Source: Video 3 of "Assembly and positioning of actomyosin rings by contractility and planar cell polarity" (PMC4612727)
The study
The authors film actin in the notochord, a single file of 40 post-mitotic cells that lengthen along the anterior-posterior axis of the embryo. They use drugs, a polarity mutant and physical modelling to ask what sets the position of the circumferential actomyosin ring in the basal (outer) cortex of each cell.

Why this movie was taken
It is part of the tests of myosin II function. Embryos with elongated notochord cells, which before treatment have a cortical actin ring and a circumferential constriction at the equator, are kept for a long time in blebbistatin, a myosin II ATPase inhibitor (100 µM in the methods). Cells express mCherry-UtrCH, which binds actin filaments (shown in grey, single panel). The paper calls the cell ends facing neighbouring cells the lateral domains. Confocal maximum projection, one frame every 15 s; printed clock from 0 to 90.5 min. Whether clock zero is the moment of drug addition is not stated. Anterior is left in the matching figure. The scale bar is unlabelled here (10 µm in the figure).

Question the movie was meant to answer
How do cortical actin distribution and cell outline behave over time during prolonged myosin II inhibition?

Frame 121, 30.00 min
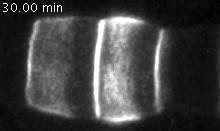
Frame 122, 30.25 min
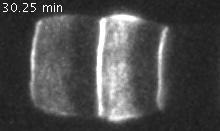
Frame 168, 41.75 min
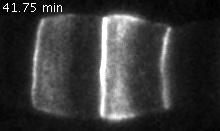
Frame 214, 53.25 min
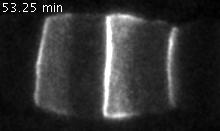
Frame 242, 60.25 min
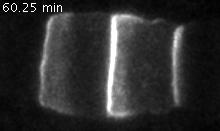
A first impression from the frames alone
The actin-dense cortex bulges while the actin-poor cortex stays narrower. Seen: from about frame 94 the convex parts of both basal edges are the actin-dense ones, and as the belt moves toward the contact the widest part of the cell moves with it, leaving a taper toward the actin-poor far domain. Simple pressure on a relaxed cell predicts the opposite, because the thinnest cortex should bulge most. Loss of hoop tension explains loss of indentation but not this correlation. Inference: a motor-poor but assembling actin network might be extensile, actin may be retained on curved cortex, or surrounding tissue and matrix may hold the actin-poor part in.

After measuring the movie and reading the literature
Myosin-inhibited actin belt sits on a bulge
When the motor myosin is blocked in sea-squirt notochord cells, the actin belt that used to pinch the cell can slide forward sitting on a swelling while the cell narrows behind it, as the authors themselves already wrote and showed.

Limits first: nothing here tests mechanism, no untreated movie could be traced, and the strong effect holds in 2 of 5 measured cells.

Normally the notochord cell's actomyosin belt pinches its waist. In this movie's brightest cell that relation turns over under blebbistatin. Early on the cell is narrowest under the belt (about 97 px against 100-103 px either side; rank correlation of actin with diameter -0.59). By frame 58 the sign has changed, and in frames 94-242 it is +0.94, on top and bottom separately. The belt region swells by about 7 px (1.5 µm), then the rear narrows by about as much; a crude volume changes by about 6-7%. A simulated straight cell with a saturated belt gives only 2 px of false width. So the reader's observation is real for that cell, though it starts earlier and is two events: swelling, then narrowing.

It is less general. With one tracer on five cells in three movies, the mid-series correlation is strong in two (main bright, Video 2), weak in two (Video 4) and opposite in one, the dim neighbour, which is wider at its actin-poor end where it joins the swollen contact. Removing the overall taper weakens the result, and a second tracer then reverses it in the bright cell. Later the actin-poor rear humps before most of the second belt's actin appears there. Local actin alone therefore does not dictate shape.

The most likely cause (inference, about 50%) is lost hoop tension at the belt, with an incompressible cell filling out there while tension or attachment holds the rear. Attachment, sheath and neighbours may do much of the shaping (about 25%): talin stays at the equator when actin leaves. Actin held on convex cortex (10%) and outward-pushing actin (5%) are not excluded but have no direct support.

The source paper already reports the finding. Moving rings 'were associated with a morphological bulge at the basal domain', with a new constriction 'in the wake of the shifting ring'. It marks this in Fig 2C' and 2H, the latter from this movie, plots ring and constriction positions, and shows it in Halocynthia and C. savignyi. Its model is one-dimensional, and the model comparison opened has no shape. What remains new is a correlation and its exceptions. Searches and two related papers read in part gave no other account. I score it low.

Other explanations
1. Sheath, adhesion, or neighbouring cells hold and shape the outline: about 25%. For: dim cell is wide where it abuts the swollen contact; talin stays at the equator after 60 min blebbistatin while actin leaves (Fig 2-supplement 2), so the attachment may stay behind the belt. Against: the front-wide, rear-narrow outline repeats per cell in Video 4 and Figs 3G, 4B, so it is not just one taper of the tail. Needs a sheath label; untested. 
2. Actin retained on or recruited to convex cortex: about 10%. For: the rear hump precedes most of the second belt's actin. Against: the first belt's actin was there first, on a dent. 
3. Motor-poor assembling actin is extensile: about 5%. For: sign of correlation in 2 of 5 cells. Against: dim cell opposite, actin-poor rear bulges later; needs assembly inhibitor or laser cut, untested. 
4. Brightness or saturation artefact: under 5%; bounded at about 2 px. 
The remainder is unassigned.

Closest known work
PMC4612727 (opened; nearest): same bulge in the same movie, plus two other species in Figs 3G and 4B. Left as new: only a per-cell correlation, its timing and its exceptions. PMC3913557 (opened, keyword passages): untreated ring sits at the constriction and contributes to elongation, which blebbistatin reduces; no blebbistatin bulge in those passages. PMC13042197 (opened, keyword passages, preprint): myosin inhibition impairs Ciona cell elongation and lumen growth; no bulge wording there. PMC7846802 (not opened, abstract only): reconstituted actin made extensile by active myosin, so not a match for a motor-inhibited belt.

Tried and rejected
Log-gradient tracer without path constraint failed on Videos 2 and 4 and was discarded there. Half-level tracer gave the same raw sign but a negative taper-removed value in the bright cell. A path-constrained tracer gave outlines for all five cells; its Video 2 top edge is spoiled by the clock and was not used, and its Video 2 rear lies close to the scale bar. Dim-cell outlines after frame 242 in a check are unreliable. Tracing Video 1 as untreated control was abandoned.

